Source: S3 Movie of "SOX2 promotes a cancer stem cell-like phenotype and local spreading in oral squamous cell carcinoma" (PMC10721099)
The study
The authors measure cancer stem cell marker genes in tumour core, close margin and distant margin tissue from patients. They then transiently knock down SOX2 by siRNA in two human tongue squamous carcinoma cell lines, CAL27 and SCC15, and test migration, spheroid formation and response to cisplatin.

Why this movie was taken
It is the control for the SCC15 wound healing (scratch) assay; a separate movie shows SCC15 cells given SOX2 siRNA. These cells received a non-targeting negative control siRNA. A cell monolayer was scratched by hand with a pipette tip, and the gap was filmed on a Leica THUNDER DMi8 system. Single panel, greyscale transmitted-light view; no fluorescent marker is described. 10x magnification, scale bar 100 µm. The caption gives 72 h in total (the methods list 0, 24 and 48 h); the frame interval is not stated and no clock is printed.

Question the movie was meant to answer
How do control SCC15 cells behave around a scratch over time, and does the area of the gap change, and if so how fast?

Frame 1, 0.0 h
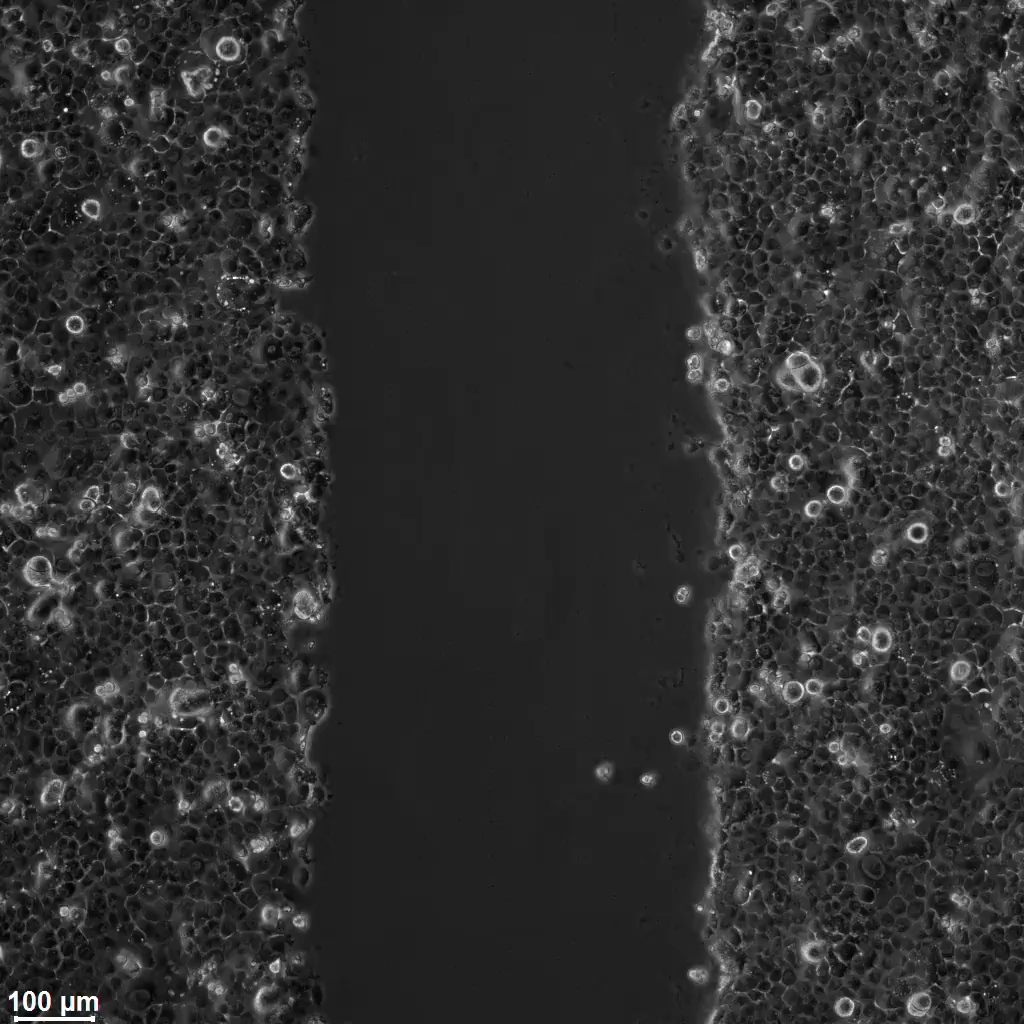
SCC15 cells are tongue squamous carcinoma cells that still behave partly as an epithelium. In such sheets, cadherin junctions couple neighbours while integrins grip the substrate. When a scratch removes neighbours on one side, edge cells typically lose contact restraint, activate Rac and extend Arp2/3-driven lamellipodia into the free space, pulling followers through their junctions. Division can add cells behind them, so gap closure over days need not be migration alone. These cells carry non-targeting siRNA, so SOX2 should be at its normal level, and this closure rate is the baseline for judging the knockdown.

At this moment the sheet is freshly wounded and has not yet visibly responded. Behind both margins the cells are confluent, packed as small polygons with phase-bright borders. The margins are ragged and piled up, with no broad, flat lamellipodia, as expected where a tip has torn cells from their neighbours. The bare strip is roughly 450–500 µm wide, many cell diameters across, and holds only a few rounded cells and fragments near one edge, probably dislodged by the scratch. Bright round cells scattered over the monolayer could be mitotic, dying or loosely attached; a single unlabelled frame cannot separate these.

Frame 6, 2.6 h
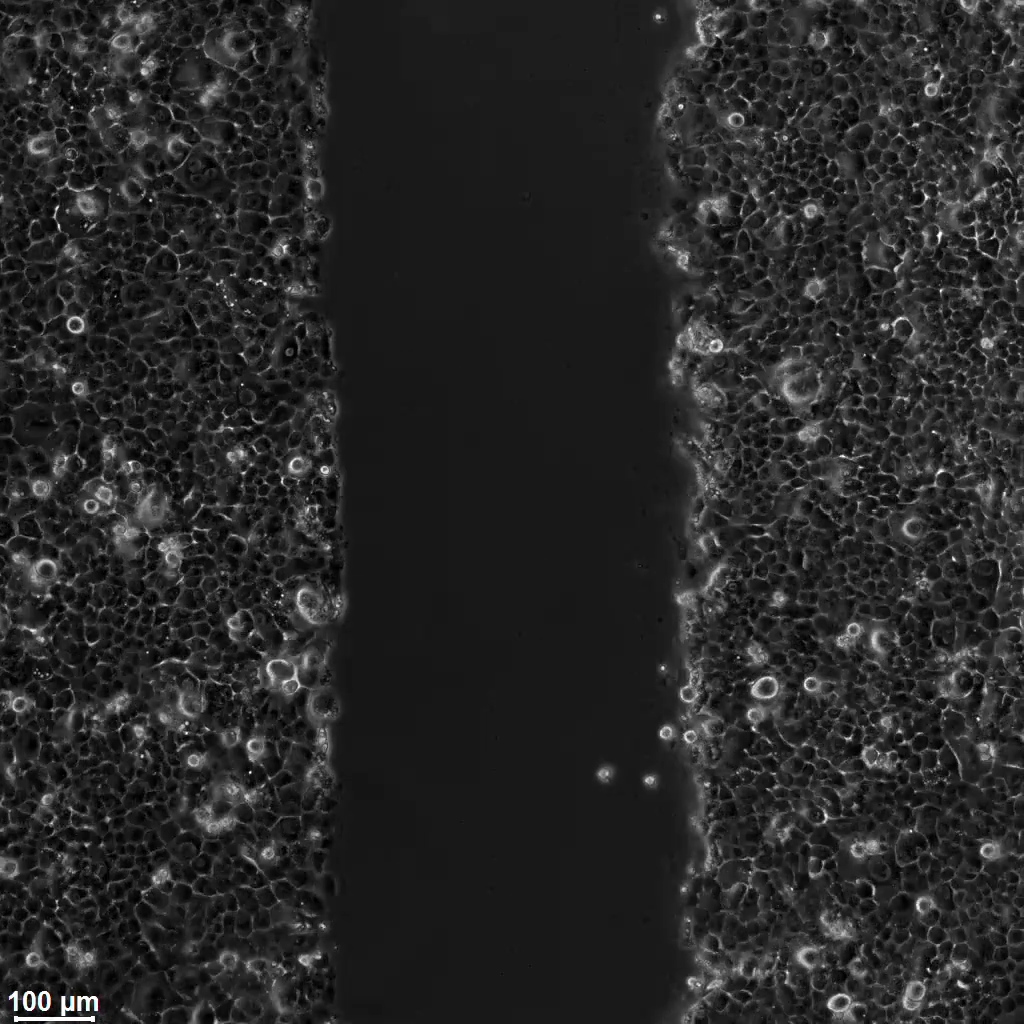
The SCC15 sheet has begun to close the wound, and both margins advance as continuous fronts. The gap has narrowed by roughly 40–50 µm, about a tenth of its width, with the right-hand front gaining somewhat more than the left. Two rounded cells lying in the gap kept their positions, so this is real advance and not field drift. The right-hand front has caught up with another rounded cell that lay just ahead of it, and a notch in the left-hand margin has filled.

No cells leave the front singly, and the monolayer behind stays confluent without tears, which fits junction-coupled, collective movement. The edges remain thick and bright without clear broad lamellipodia, so respreading of piled-up edge cells, or thin protrusions not resolved here, probably contributes. Division is unlikely to explain much of this advance within 2.6 h. Several bright round cells on the sheet have shifted or disappeared, suggesting that some were loosely attached or only transiently rounded.

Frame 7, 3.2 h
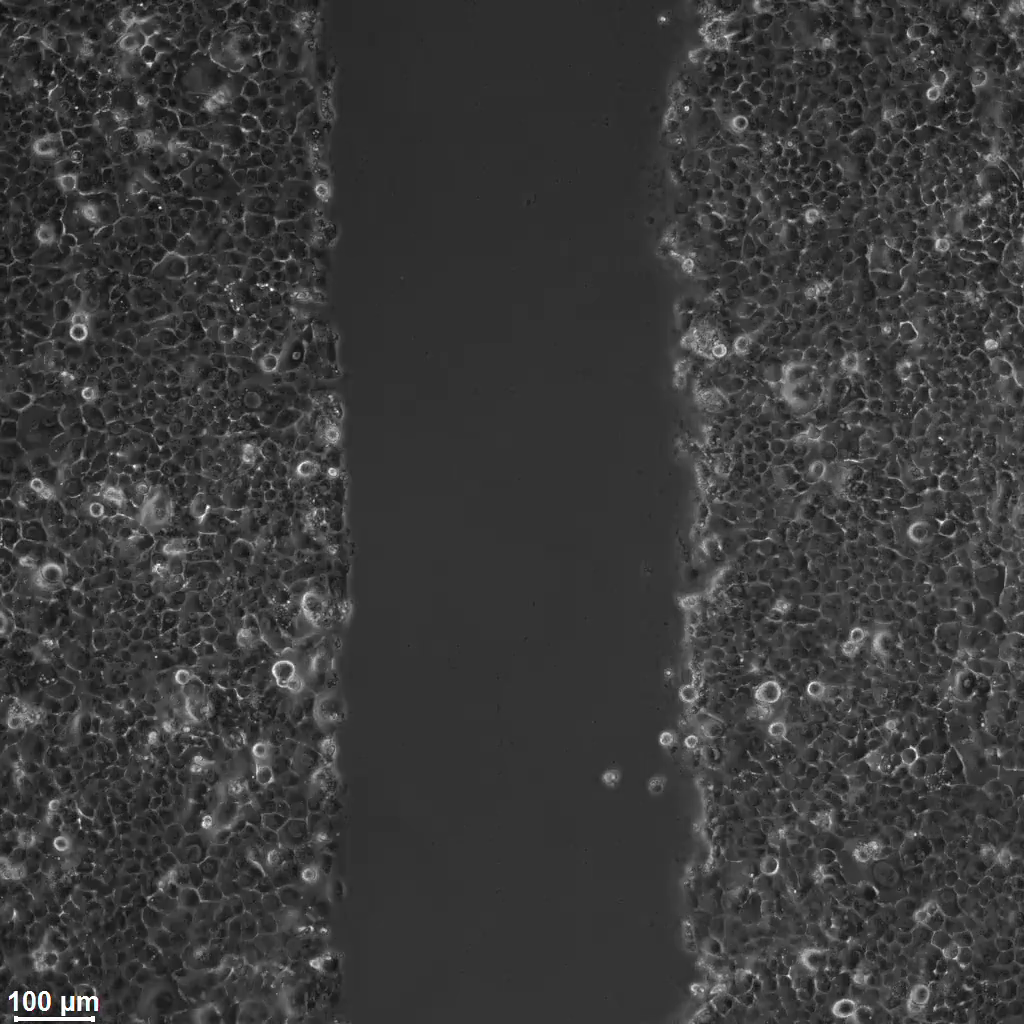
The SCC15 sheet is still creeping into the wound, but the gain over 0.6 h is small: the gap narrows by only about 5 µm, much less than a cell diameter. Cells across both sheets shift a few micrometres in roughly the same direction, so part of the left front's apparent advance is field drift, and the change in gap width is the safer measure. So small a gain is not enough to say that closure has slowed.

Both fronts remain continuous, with piled-up cells at the margin, no clear broad lamellipodia and no single cells leaving. The leading rows are probably still organising protrusion and traction while their junctions hold.

Turnover on top of the sheet is faster: behind the left front, a bright granular cluster has dispersed or lifted off, while a second round cell appears beside an existing one. That pair could be daughters or two rounded neighbours, since no division was seen.

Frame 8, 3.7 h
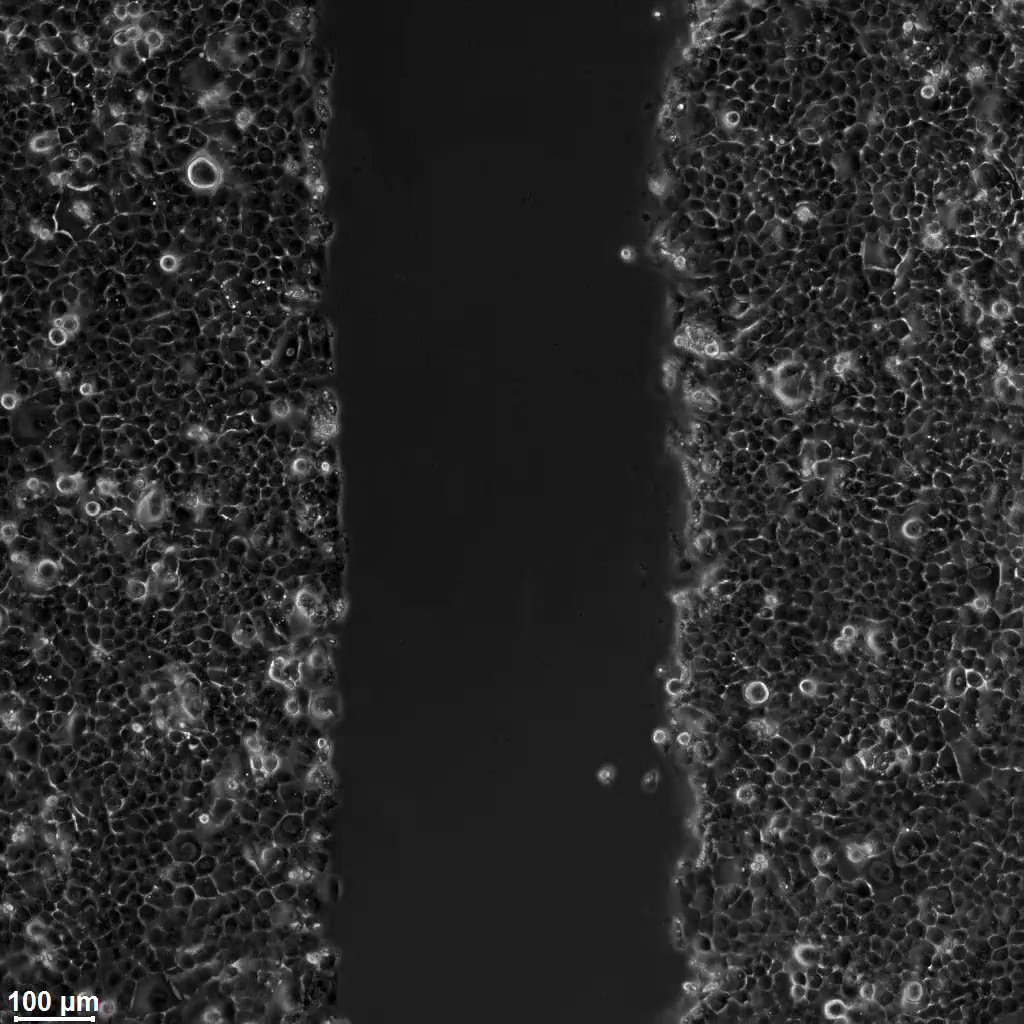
The SCC15 sheet keeps inching into the wound: the gap narrows by about 6 µm in this half hour. The left margin appears to retreat slightly, but cells deep in both sheets and specks on the bare substrate shift the same way by about 6 µm, so this is field drift, not retraction. Relative to the substrate the left edge holds still and the right front supplies the gain. Both fronts stay piled-up, ragged and continuous. Since 2.6 h closure has run near 10 µm/h, about half the pace of the first two hours, perhaps because initial respreading of edge cells is ending.

Rounding cells account for most of the other visible change. Over the left sheet a large, bright, round cell appears. A smaller one takes the place of a broad, flat polygonal cell that sat at the same spot half an hour earlier, so a member of the sheet has rounded up there, probably for mitosis. A rounded pair slides roughly 20 µm across its neighbours, which fits loose attachment. A round cell beside the left margin flattens into a granular patch. A rounded cell newly lying just ahead of the right front has no visible protrusion, so it probably settled or was shed there.

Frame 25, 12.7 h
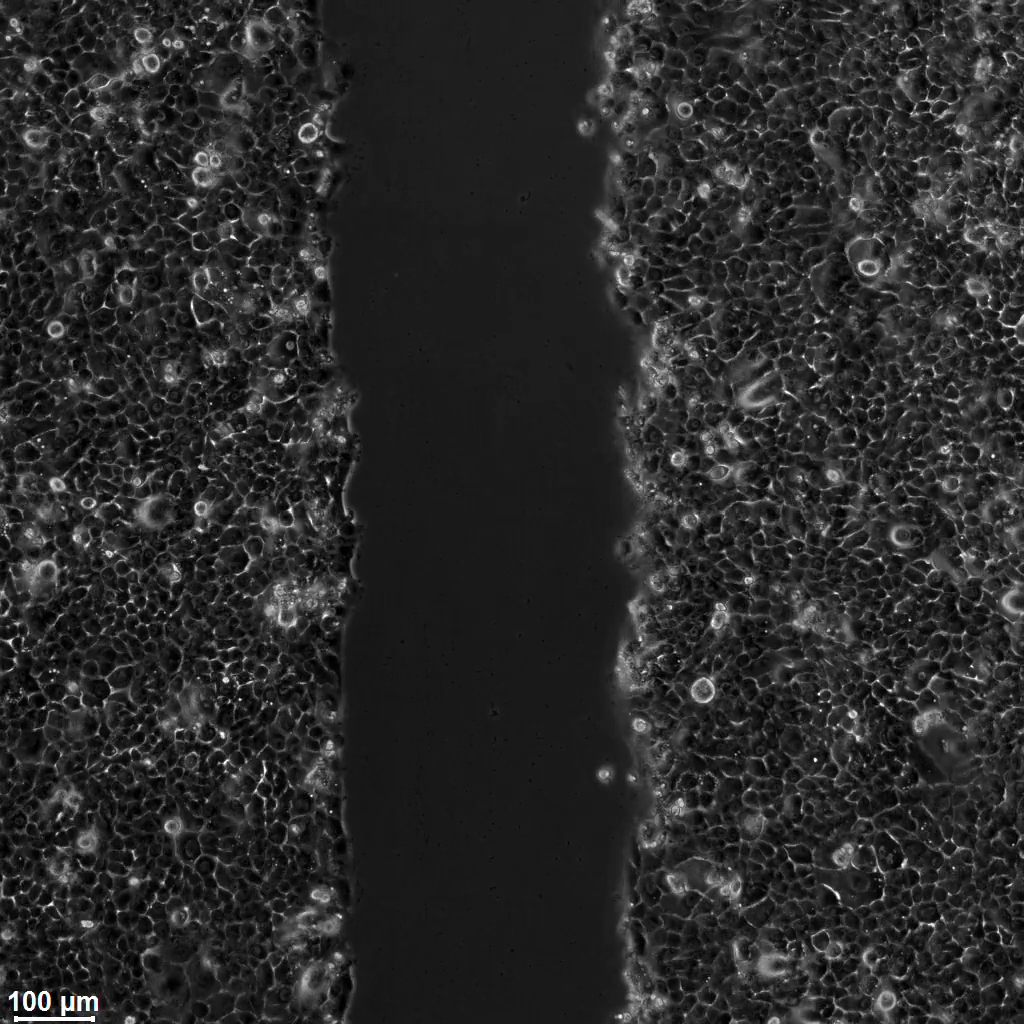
The SCC15 sheet closes steadily as a collective: the gap narrows by about 75–80 µm in 9 h, from roughly 420 to 345 µm, or about 8–9 µm/h. A rounded cell lying in the gap holds its position, so drift is not the cause.

The right front does most of the work, advancing about 65 µm against 10–20 µm on the left. Movement reaches far into the right sheet: cells move about 50 µm near the margin, 40 µm at 160 µm behind it, 20 µm at 300 µm and still about 14 µm at 400 µm. On the left they move about 10 µm near the margin and 4 µm at 300 µm. This gradient fits followers being pulled through junctions.

The sheet also makes new cells while it moves. In both sheets at least ten flat cells round up in place, appear half an hour later as a pair of small round cells, and flatten back among their neighbours, as dividing epithelial cells do. One such division lies only about 50 µm behind the right front.

The right front has become uneven, with one stretch bulging ahead and the next lagging. Smooth, scalloped arcs now line part of the left margin, probably spread edge cells or tensioned actin cables. No cells leave singly.

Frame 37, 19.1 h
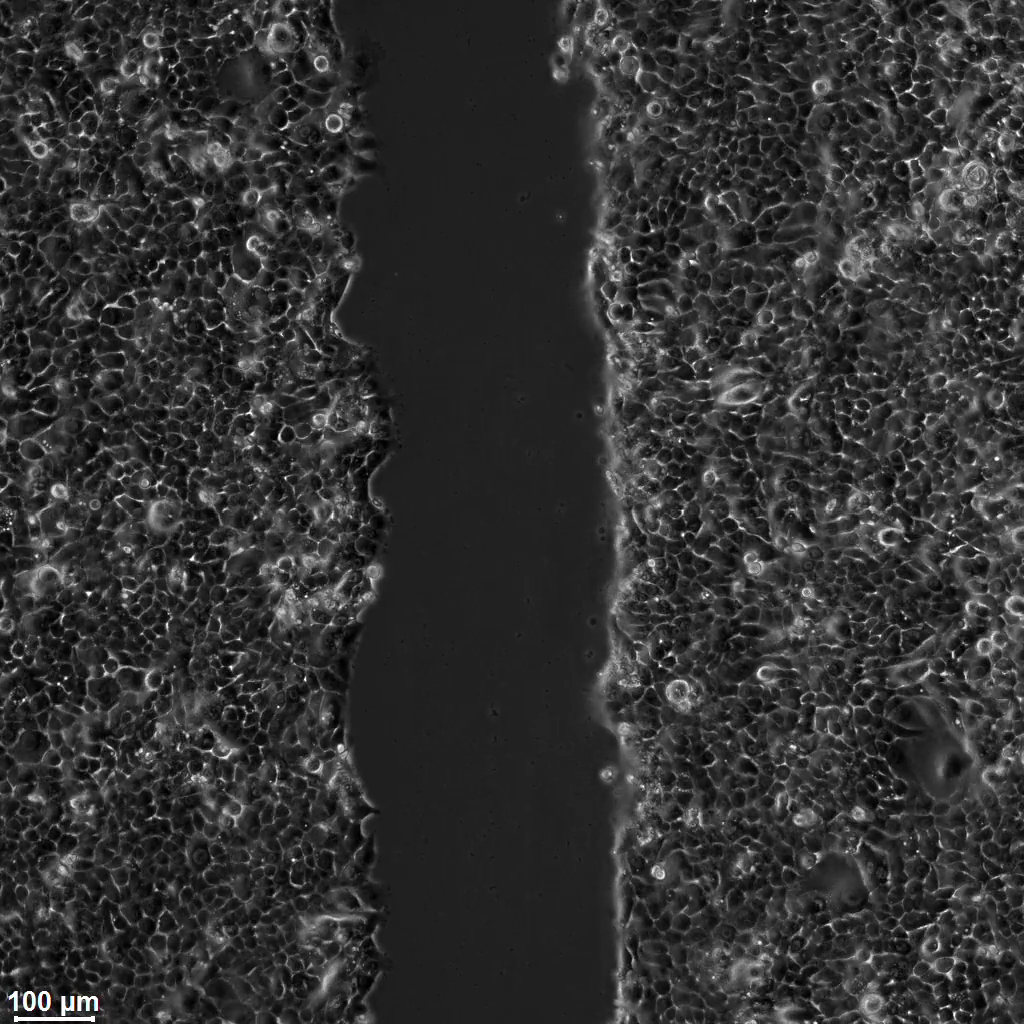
The SCC15 sheet keeps closing the wound collectively at the same pace, and its two margins now share the work. The gap narrows from about 345 to 295–300 µm in 6.4 h, again roughly 8 µm/h, while specks on the bare substrate stay put. The left front gains a little under 30 µm and the right about 23 µm, so the earlier asymmetry was not a fixed difference between sides.

The right front straightens mainly by about 16 h as its lagging notch moves up nearly 40 µm and the neighbouring bulge barely advances. Later the left front becomes more scalloped: some stretches push ahead by up to about 50 µm, while smooth concave arcs between them lag. This suggests leader-like groups separated by tensioned edges, possibly actin cables, though actin is unlabelled.

The right sheet moves about 22 µm at 160 µm behind the front, 16 µm at 300 µm and still 7 µm at 400 µm; the left sheet, which now also flows, moves 12 µm at 160 µm and 8 µm at 300 µm. This supports junctional coupling of followers on both sides. Cells within both sheets continue to round up and split in two, so division adds to the supply behind the fronts. No cells leave singly.

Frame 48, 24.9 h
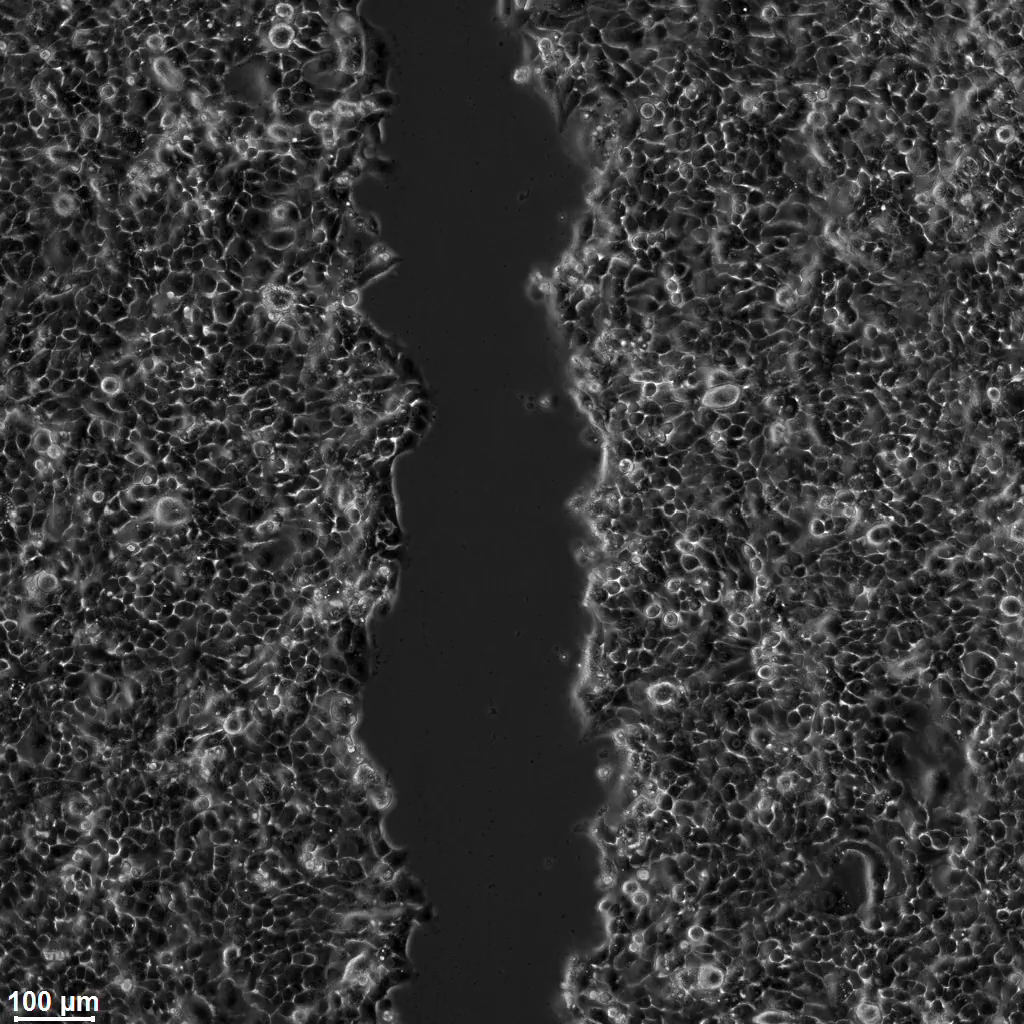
The SCC15 sheet keeps closing as a collective, and slightly faster: the gap narrows by about 60–65 µm in 5.8 h, from roughly 300 to 235–240 µm, or about 11 µm/h against 8 before. Substrate specks shift only 2–3 µm. Both fronts now contribute about equally, near 30–35 µm each.

The right front, nearly straight at 19.1 h, becomes scalloped from about 22 h. Small groups gain up to 60 µm while the arcs between them lag, the pattern seen earlier on the left. This fits leader-like groups emerging along the edge, with the lagging arcs perhaps held by actin cables. On the left, the broad concave bay partly fills.

Followers still move with the front: the right sheet shifts about 15 µm at 160 µm behind it and 7–10 µm at 350 µm.

Many of the bright round cells gathering behind the right margin are dividing. Several round up, appear as side-by-side pairs half an hour later and flatten back into the sheet. One does so at the very edge near 22 h, and its products join a protruding group, so division supplies the front itself. A small round body ahead of the right front stays unspread and was probably shed.

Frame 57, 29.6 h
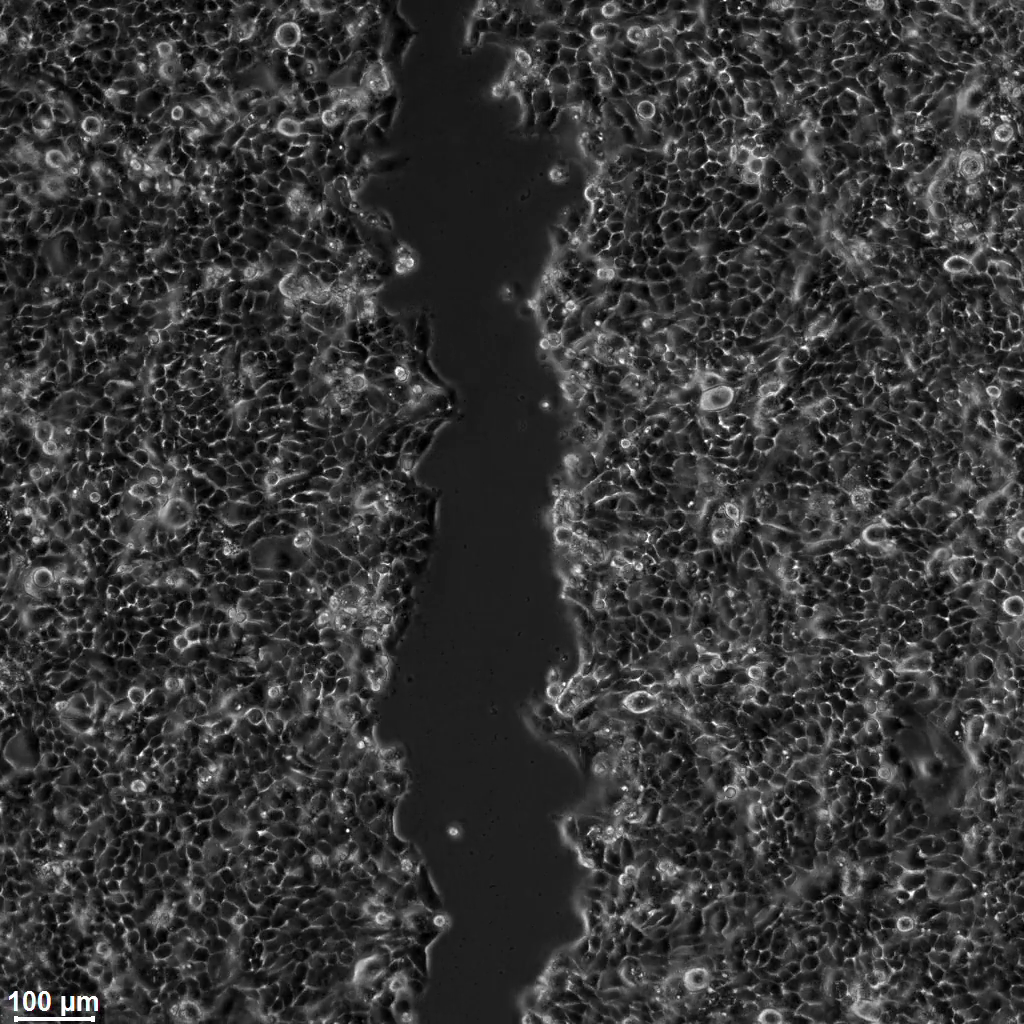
The SCC15 sheet keeps closing collectively and perhaps slightly faster: the gap narrows from about 235 to 170–175 µm in 4.7 h, roughly 13 µm/h. Substrate specks hold position. The right front gains about 35–40 µm, the left about 25 µm.

Advance remains patchy. The left front fills much of its central concave bay, moving up to about 45 µm there, while facing bays higher along the wound barely change. Lower on the right, a group pushes about 75 µm ahead behind a thin, smooth-edged flap, with elongated cells trailing. This is the clearest candidate so far for a broad lamella and its followers.

One bright oval cell about 90 µm behind that tip moves roughly 30 µm. Another, elsewhere and about 160 µm behind the front, moves only 8 µm while its front gains about 45 µm, so intervening cells probably spread or divide.

Several small round bodies appear in the gap without spreading, probably shed cells rather than migrants.

